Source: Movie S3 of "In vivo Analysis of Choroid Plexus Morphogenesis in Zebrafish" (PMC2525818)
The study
The authors film living zebrafish embryos to describe how the choroid plexus of the fourth ventricle (the tissue that produces cerebrospinal fluid) forms, and compare normal embryos with mutants in Notch or Hedgehog signalling.

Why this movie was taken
It is part of the description of normal development, one of a series covering successive ages. The embryo is from the enhancer-trap line Gateways (SqET33-E20), without the mutations. GFP, shown in grey, marks cells in the roof of the fourth ventricle, including the tela choroidea, the sheet that precedes the choroid plexus; the rhombic lips border this roof. GFP is also expressed at some other sites. Dorsal view, anterior probably towards the bottom right, as in the paper's matching stills. The anaesthetised embryo is held in agarose at 28°C. Each frame is a 3D reconstruction of a confocal z-stack, 15 min apart, from 36 to 48 h after fertilisation; the printed clock runs 0 to 705 min. No scale is given. Pink outlines, red dots and green arrows were added by the authors to point out individual cells; they are not fluorescence.

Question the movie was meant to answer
How do the GFP-positive cells in and around the roof of the fourth ventricle behave during this period, and do they all behave alike?

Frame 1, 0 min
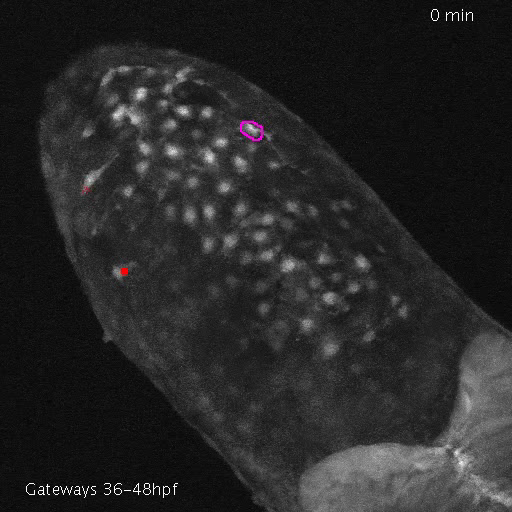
The roof of the hindbrain's fourth ventricle is at this stage a thin epithelial sheet, the tela choroidea, stretched between the rhombic lips over fluid-filled space. In vertebrates generally, part of this roof becomes the choroid plexus, whose epithelium moves ions and water from the blood side into the ventricle to make cerebrospinal fluid; the sheet must therefore be reshaped into a compact organ. The Gateways enhancer trap lights up individual roof cells, so their movements can be followed, but GFP alone does not prove that every labelled cell belongs to the tela or will join the plexus.

At 36 h the roof has not condensed. Dozens of GFP-positive cells lie as separate, rounded spots in a long field with a narrow waist, with dark gaps that probably hold unlabelled or weakly expressing cells. The paired lobes beyond the probable anterior end are probably the optic tectum, and the dark zone between them and the roof probably contains the GFP-negative cerebellum.

The labelled population already looks mixed. Toward the lateral and posterior margins, several cells are elongated or carry thin processes, including one dotted cell and the outlined cell, unlike the compact cells of the central field. Such shapes suggest motile cells or another cell type, but one frame cannot show movement. Tracking will test whether central cells shift together as a sheet while these marginal cells travel independently.

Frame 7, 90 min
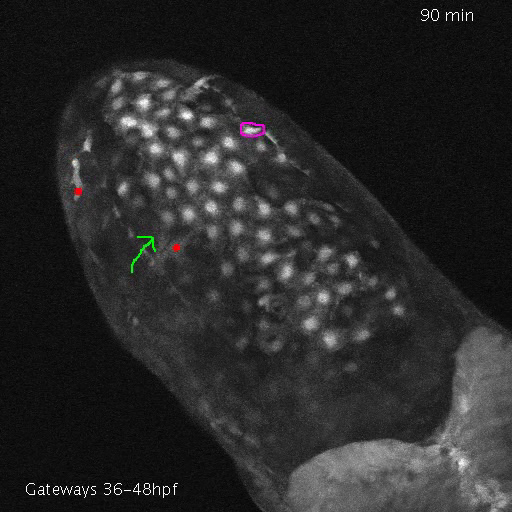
The labelled cells now separate by behaviour, as the first frame hinted. The central roof cells keep their neighbours, as expected of cells held by junctions in an epithelium, but the sheet is not quite still: its anterior and posterior cells move toward each other, shortening their spacing along the head-tail axis by about 3–4%, without narrowing. Their GFP becomes brighter while the brain lobes do not, so reporter is probably accumulating.

The two dotted marginal cells crawl independently. One travels from the lateral margin toward the central field, turning from compact to branched by 45–60 min and becoming faint by 90 min, perhaps as it spreads or moves deeper. The other swings its long process around, shifts posteriorly along the margin until about 60 min, then elongates along the edge in the opposite direction. They are not alone: an unmarked bright cell at the posterior end stretches across several roof cells at 30 min and is compact again by 45 min. Such rapid extension and re-orientation suggests actin-driven migration without stable attachment to the sheet. This line also labels migratory microglia (PMC5770639), so cells of the macrophage lineage are likely, but the movie does not identify them.

The outlined cell on the opposite margin barely moves and keeps its elongated form, so elongated shape alone did not predict migration.

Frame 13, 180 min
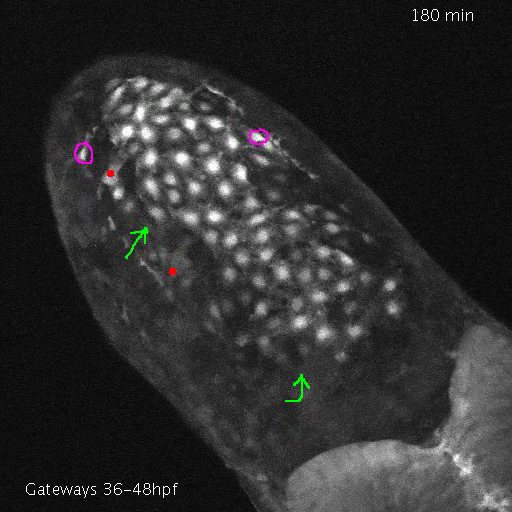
The lateral migrating cell now turns inward and crawls up to the roof sheet. Its body stays along the margin until about 135 min while a branch reaches inward, and the body follows by 150–165 min, leaving it against a labelled cell already resident at the roof's edge at 180 min. Protrusion first and body afterwards fits actin-driven crawling, perhaps guided by a cue or substrate near the roof; contact does not show that it joins the epithelium. Its newly outlined neighbour hardly moves, so even adjacent marginal cells differ, as does the outlined cell opposite, which becomes more compact but stays put.

The other tracked cell remains faint and diffuse. It no longer approaches the roof but drifts slowly anteriorly and back toward the margin.

The labelled population also begins to grow at its edges: dim round cells emerge beside the waist and along the anterior-lateral border, near the authors' arrows. They brighten mainly where they lie, which fits reporter switching on or a rise into the imaged depth better than a long inward migration.

The roof cells keep their order while the field's two ends draw together, shortening it by about 4% without narrowing. The head outline does not shorten, so early collective contraction is more likely than tilt.

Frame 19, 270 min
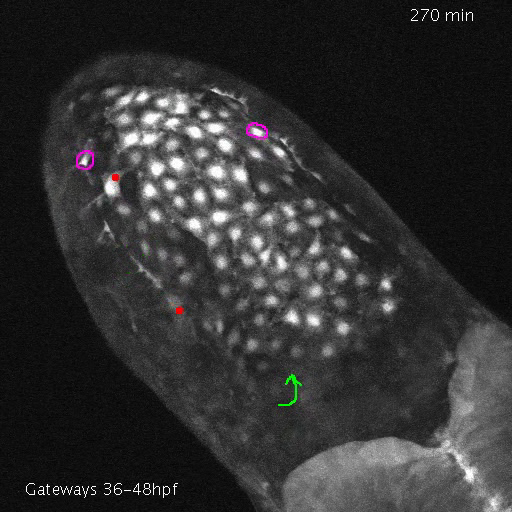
The labelled population keeps growing at its lateral edges. Along the margin where the two tracked cells lie, the dim round cells that had begun to appear become a loose row, more join at the anterior-lateral border, and the gap on the opposite margin also gains signal. Beside the waist they brighten largely in place, without moving toward the midline, so they are probably switching on or accumulating reporter; cells rising into the imaged depth are an alternative. I see no divisions.

The roof sheet is already contracting along its head-tail axis. Its anterior and posterior cells move toward each other by almost half a cell spacing each, shortening the spacing by about 6%, while its width is kept or slightly increased. The head does not shorten with it, so tilt is an unlikely cause. The central cells keep their order, as expected of a connected epithelium.

The first tracked cell stays against the roof, overlapping the resident cell, so the bright, compact body seen there is probably both cells together; it still holds a fine process. Contact has paused its travel without visibly making it an epithelial cell. The other tracked cell moves on, anteriorly and outward, away from the roof. The long beaded process near it was there before and stays as the cell leaves, so it probably belongs to something else. Both outlined cells stay put, so marginal cells still differ.

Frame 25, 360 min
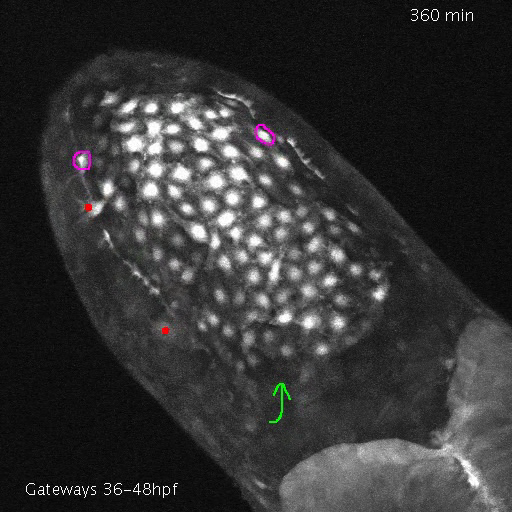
The first tracked cell leaves the roof again. It stays against the sheet until about 300 min, then by 315 min its body has slid outward along its process, and it remains stretched between the roof edge and the margin. The compact, bright resident cell stays behind where the two had overlapped. Approach, pause and departure suggest weak, reversible adhesion, perhaps in a patrolling or guidance-sensing cell, and argue against incorporation into the epithelium.

The second tracked cell, still a faint, diffuse spot, now drifts mainly outward, away from the roof, and has almost stopped advancing anteriorly. Like the first, it approached the roof and retreated without joining it. The outlined cell near the first lengthens, then rounds up by 360 min without travelling; the opposite one stays beside its neighbours.

The roof cells keep their order while the dim lateral row brightens further. The sheet shortens by another 5% or so from both ends without narrowing, and a few central cells crowd together. The contraction continues at a similar pace to before, while the head outline does not shorten.

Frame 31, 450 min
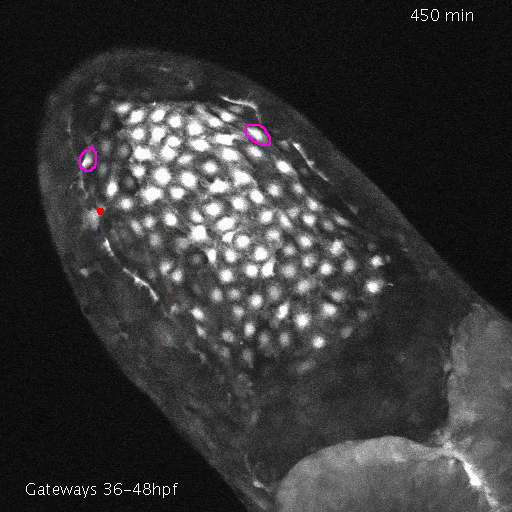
The roof sheet keeps condensing along its head-tail axis, at about 6% over these 90 min, as fast as at any time so far. Its posterior cells move anteriorly and its anterior cells move back, each by nearly half a cell spacing, while the sheet itself does not narrow; only the outlined cells on opposite sides come slightly closer together. The thin processes along both margins barely move and the head does not shorten, so tilt is an unlikely cause. Many central cells crowd together and turn angular while broadly keeping their order, as expected if contractile junctions pull a connected epithelium inward. This shift is gradual.

One cell in the anterior half of the field acts differently from its neighbours: it is drawn out with a long tail until about 390 min, then shortens into a compact, angular body from 405 min, probably by retracting the tail or by being squeezed.

The first tracked cell stalls between roof and margin and dims, changing shape without travelling. The second has stopped too: its mark ends after 405 min, but a faint, diffuse spot persists where it last lay, outside the beaded process, so the end of the mark is not evidence that the cell left or died.

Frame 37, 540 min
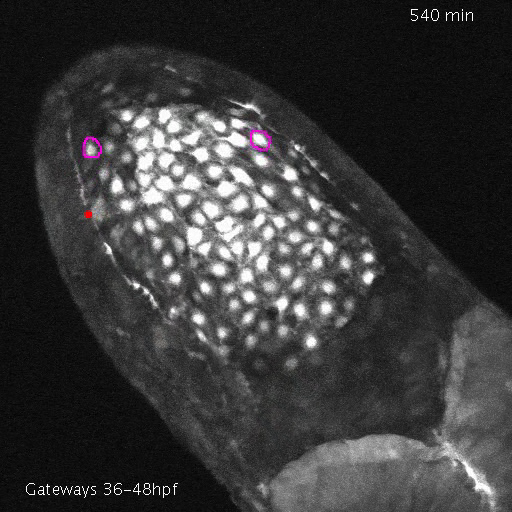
The roof sheet keeps shortening along its anteroposterior axis, by about 5%, and does not narrow. Its posterior edge moves slightly anteriorly while its anterior cells shift back. The brain lobes shift back a little too, so part of the anterior change may be whole-head movement, but the opposite shift of the posterior edge suggests real contraction. Central cells crowd into bright, angular groups, plausibly as connected junctions tighten. At the anterior corner one cell keeps a short, blunt process pointing outward until about 525 min, fading by 540 min, even as its body draws in; it may be a residual attachment or a probing edge.

The outlined cells approach each other across the roof by a little under one cell spacing. One slips posteriorly and toward the midline and rounds up, mostly after 525 min, while the other shifts slightly anteriorly. Because the sheet between them does not narrow, this looks like local settling of the marginal cell rather than general convergence.

The first tracked cell remains a dim, diffuse body between roof and margin. The lateral row beside it brightens in place, and faint cells appear behind the posterior edge, probably through reporter accumulation or a change in depth. The marginal processes persist and look beaded, so some may be axons.

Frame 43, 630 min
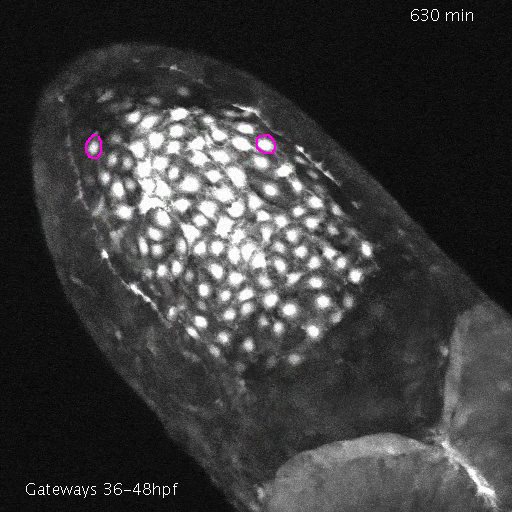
The roof sheet keeps shortening from both ends, and this time the contraction is easier to separate from head movement: its anterior cells draw back while the brain lobes beside them barely move. The posterior edge advances slightly, but the sides do not visibly narrow. Central cells pack into tighter angular clusters and largely keep their neighbours, plausibly because junction-linked actomyosin shrinks the cell surfaces; thickening or folding is possible but unresolved in this view.

Lateral-row cells near the first tracked cell also crowd together, some becoming narrow and arranged in an arc, so these later-brightening cells now probably deform with the sheet.

The outlined cells do not converge; each shifts only slightly. The first tracked cell remains a faint, spread body against the margin, and its mark ends after 585 min although signal persists there, so loss of the mark is not evidence of death. Its early travel has stopped while the sheet still contracts.

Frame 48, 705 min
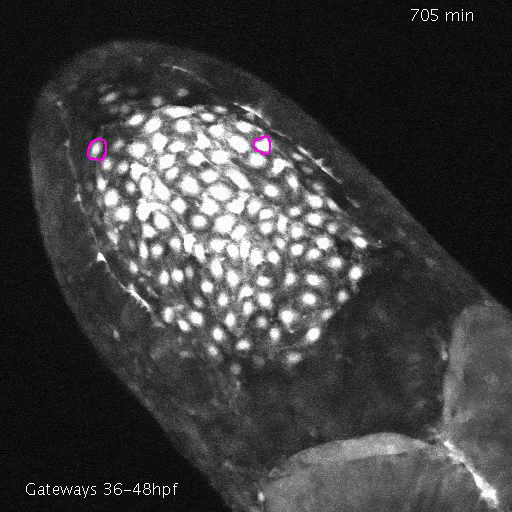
The roof sheet contracts more slowly now. Its anterior margin still draws in slightly at the sides, but its posterior edge hardly moves and the brain lobes stay put. The outlined cells end a little closer, by about as much as they fluctuate, so sustained narrowing is still not shown by the last frame.

Individual cells change shape more than position. One cell in the crowded lateral half develops a fine strand toward a bright cluster behind it from about 660 min; the strand thickens to a band by 705 min. It may be stretched between neighbours or crawling over them; this view cannot separate these. A posterior-edge cell flattens along the border, plausibly under tension, and an anterior-corner cell draws inward while keeping an outward process, perhaps a residual attachment.

Across the whole movie, then, the cells do not behave alike: most roof cells deform collectively and keep their neighbours, while a few marginal cells travelled early and independently. No compact plexus has formed by 48 h.

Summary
The fourth-ventricle roof is an epithelial sheet that is reshaped into the choroid plexus. At 0 min its GFP-positive cells are scattered, dim and rounded, in a field with a narrow waist. They brighten in place, probably as reporter accumulates. From about 90 to 180 min onward, dim cells appear along the lateral and anterior-lateral margins and fill the waist, giving a continuous oval by 540 min. Throughout, the sheet shortens anteroposteriorly: the spacing of tracked cells falls by 3–4% per 90 min at first, 5–6% from 180 to 540 min, and about 2% in the last 75 min, roughly 30% in all. The same cells do not draw together across the midline, and the head does not shorten, so tilt is unlikely. Junction-linked contraction is a plausible cause. Newly labelled cells also raise the density, so crowding alone overstates compaction, and saturated signal may exaggerate the angular shapes. Two dotted marginal cells behave differently: each approaches the roof and retreats. One reaches it by 165–180 min and slides away by 315 min; the other comes nearest at about 90 min, then drifts anteriorly and outward and stops, persisting as a faint spot after its mark ends at 405 min. At 48 h the roof is denser but still a broad field; in the authors' next movie it condenses into a compact mass.

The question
The movie clearly shows that the cells do not behave alike, but only partly shows what each group does. Most central cells keep their order and converge along the head-tail axis (0, 360 and 705 min). The dotted cells travel separately, as do unmarked cells at the posterior end in the first hour; this line also labels migratory microglia (PMC5770639), a likely but unproven identity. The outlined cells change from elongated to rounder or angular with little net travel (180 to 705 min), ending about one cell spacing closer together, mainly because one settles medially between 450 and 540 min. Labelled cells added at the edges mostly brighten where they lie or move with the sheet. Origin, identity and incorporation remain unanswered.

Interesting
1. Labelled cells increase mainly at the lateral and anterior-lateral margins, without divisions that I could see. Those beside the waist brighten without moving toward the midline, while anterior ones move posteriorly with the sheet's border. They may switch on the reporter in place or have left the rhombic lips before they became visible; in zebrafish, progenitors at the roof's edge can turn directly into roof cells (PMC6395062). I am confident of the increase, not its source; photoconverting rhombic-lip cells and following them would distinguish these.

2. The sheet shortens by about a third while its labelled field grows wider, and a few dim cells remain outside its sharp posterior border (540 and 705 min). Tension may be directional, with these cells uncoupled from the sheet or lying at another depth. I am confident of the shortening. Laser cuts in perpendicular directions, with membrane and myosin reporters, would test the tension; optical sections would locate the cells.

3. Beaded processes persist along both margins while the sheet deforms (360 to 705 min), and one stays in place as the second dotted cell leaves it. They may be axons or processes of resident marginal cells. Their persistence is clear but their identity is a guess; co-labelling with neuronal, neural crest and macrophage reporters would test it.

